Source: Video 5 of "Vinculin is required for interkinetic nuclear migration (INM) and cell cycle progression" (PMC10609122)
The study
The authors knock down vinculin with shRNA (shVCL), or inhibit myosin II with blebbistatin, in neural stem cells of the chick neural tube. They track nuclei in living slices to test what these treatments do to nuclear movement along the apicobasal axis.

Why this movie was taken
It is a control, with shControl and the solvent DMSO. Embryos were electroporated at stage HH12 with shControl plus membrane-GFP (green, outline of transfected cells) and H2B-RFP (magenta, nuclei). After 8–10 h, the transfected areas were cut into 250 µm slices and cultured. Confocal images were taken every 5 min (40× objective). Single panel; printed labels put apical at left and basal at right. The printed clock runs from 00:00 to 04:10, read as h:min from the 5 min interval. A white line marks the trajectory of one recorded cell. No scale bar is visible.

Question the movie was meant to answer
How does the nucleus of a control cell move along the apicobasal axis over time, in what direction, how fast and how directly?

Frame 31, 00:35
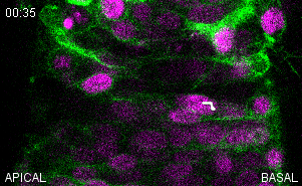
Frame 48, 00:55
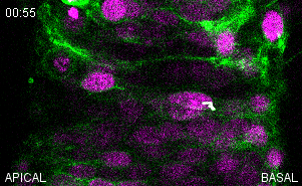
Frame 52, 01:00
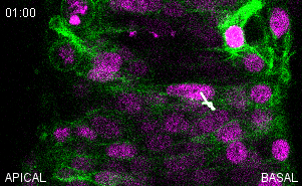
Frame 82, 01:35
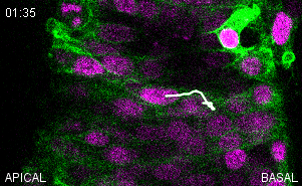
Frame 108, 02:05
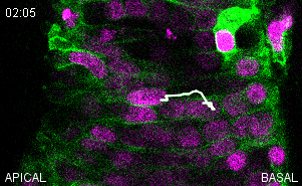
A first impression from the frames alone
A hollow membrane-GFP loop projects beyond the basal surface for about 25 minutes and then disappears. Seen: at 01:10 a small, bright, ring-like membrane profile with a dark centre sits just outside the basal border, apparently on a short stalk. It remains at 01:15, 01:25, 01:30 and 01:35 and is absent at 01:45. It holds no H2B-RFP and is much smaller than a nucleus. The notes do not mention it; the basal bulge described before 01:00 was a different, broader outline. Inference: it could be a bleb or looped protrusion, a vesicle on a retraction fibre, or the cross-section of a process from a cell crawling on the surface. The neighbouring basal nucleus bends and narrows afterwards, by 01:45 to 02:05, so the protrusion could have preceded a change in that cell's shape, but the link is a guess.

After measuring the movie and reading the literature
A brief membrane bulb outside the neural tube
In one control movie, one small membrane-outlined object sits outside the basal edge of the neural tube for about half an hour; it is probably an ordinary protrusion of a labelled cell lying on the tube's surface, though its parent cell and its purpose are untested.

The tests that would settle this could not be run: there is no z-stack, lineage marker or laminin in the posted movie. What follows concerns one object in one control slice.

Seen. Just outside the basal edge, a membrane-GFP ring about 9 px wide (about 3 µm) is visible in 7 of 7 images from 1:05 to 1:35, and a ring detector finds it in 6 of those 7. By 1:40 only a tapering spike remains. It holds no histone signal and changes shape while the surrounding tissue barely changes. The detector also fires on membrane pockets elsewhere, at 2:05 and 3:55, so identification rests on the eye as well.

Two corrections. The movie jumps at 1:00: nuclear image correlation falls to 0.45 and the field shifts about 8 px, so the bulb's birth cannot be dated. And its centre is not empty: GFP is about half the wall brightness. A simulated shell fits better than a flat loop, but only with assumed blur.

Inferred. The bulb most likely belongs to a labelled cell lying flat on the basal surface. It is attached on its inner side near that cell's nucleus, filaments arise there earlier, and a membrane pocket appears at the nucleus's tip later. The stalk measurement took the maximum over a wide band, so it supports rather than proves this. Neural crest identity is a guess.

Against a role in movement. The ring moves back toward the nucleus before disappearing and the GFP front retreats while the nucleus advances. The nuclear profile passes the ring's level only at about 2:55, and its later advance may include a second nucleus. The proposed bending and narrowing fails on timing: lengthening happens during the ring, width does not fall by 2:05, and much of the bend looks like an overlapping nucleus that separates at 2:20.

Repeats. 1 of 5 other movies, V7 (vinculin knock-down), has comparable loops by eye; 4 of 5, including the other control, do not. Treatments cannot be compared.

In print. The ring appears, unannotated, in two panels of Fig. 5A. The passages searched do not mention it; Fig. 6, a plot figure, was not viewed. The nearest paper opened describes zebrafish neural crest cells blebbing at the basal neural tube. What is left is a single unmarked chick example: ordinary protrusive behaviour, of low interest.

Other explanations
(1) Endfoot or process of a neuroepithelial cell, about 15%. For: very bright neighbouring cell; the stalk measure is loose. Against: the visible stalk runs outside the border.
(2) Stable process seen only while in the focal plane, about 15%. For: refocus at 1:00; only a spike at 1:40. Against: shape changes while image correlation stays 0.90-0.95. Slow local focus change is not excluded.
(3) Vesicle or cut debris, about 10%. For: slice preparation; nearly separate at 1:35. Against: it stays attached in the same place for 30 min.
(4) Causal claim that the protrusion precedes bending and narrowing of the nucleus, about 5%. Timing: length rises from 25 to 35 px between 1:00 and 1:20, during the ring, not after it. Against: width does not fall at 1:45-2:05 (17-20 px, against 15-19 px during the ring); narrowing to 14-15 px comes at 2:20. The fall in solidity (0.95 to 0.84) looks mostly like a second nucleus overlapping from above: at 2:20 area drops from 476 to 388 px and solidity recovers to 0.92. One cell, no control.
(5) Compression or display artefact: not credible for an object in seven distinct images with a dark surround, though wall saturation limits brightness measures.

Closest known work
NEAREST: PMC8296657 (opened in passages), a review of live EMT imaging. Zebrafish neural crest cells round up and bleb at the basal neuroepithelium, then become protrusive and migrate. Same: blebbing at the basal surface of the neural tube. Left as new: at most one example in a chick slice, in a cell of unproven identity and elongated rather than round. The primary zebrafish study it cites was not opened.
PMC6584357 (opened in passages): zebrafish newborn spinal neurons extend transient basal protrusions for hours (mean maximal extension 86.8 µm). Same: transient, basal surface. Differs: two long arms from an apically attached cell; ours is short and round.
PMC8995095 (opened in passages): chick neuroepithelial endfoot protrusions with a membrane GFP. Same tissue and type of label. Differs: apical and sub-apical.
PMC4301650 (search entry only): zebrafish neural crest filopodia.

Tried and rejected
Ring detector across movies: V3 hits up to 128 proved to be a gap beside a saturated cell; V4 hits (up to 62) were ragged bulges or a blurred cell; V2 reached 21 and V6 28; V7 up to 58, some of them loops by eye. The detector is not specific, so repeats rest on the eye, and brightness differs too much to compare treatments. Dating the onset: rejected because of the jump at 1:00. Nuclear bending and narrowing as a consequence: not accepted, timing and a second nucleus speak against it. Ten searches found no report of such a bulb in chick slices; weak evidence of absence.

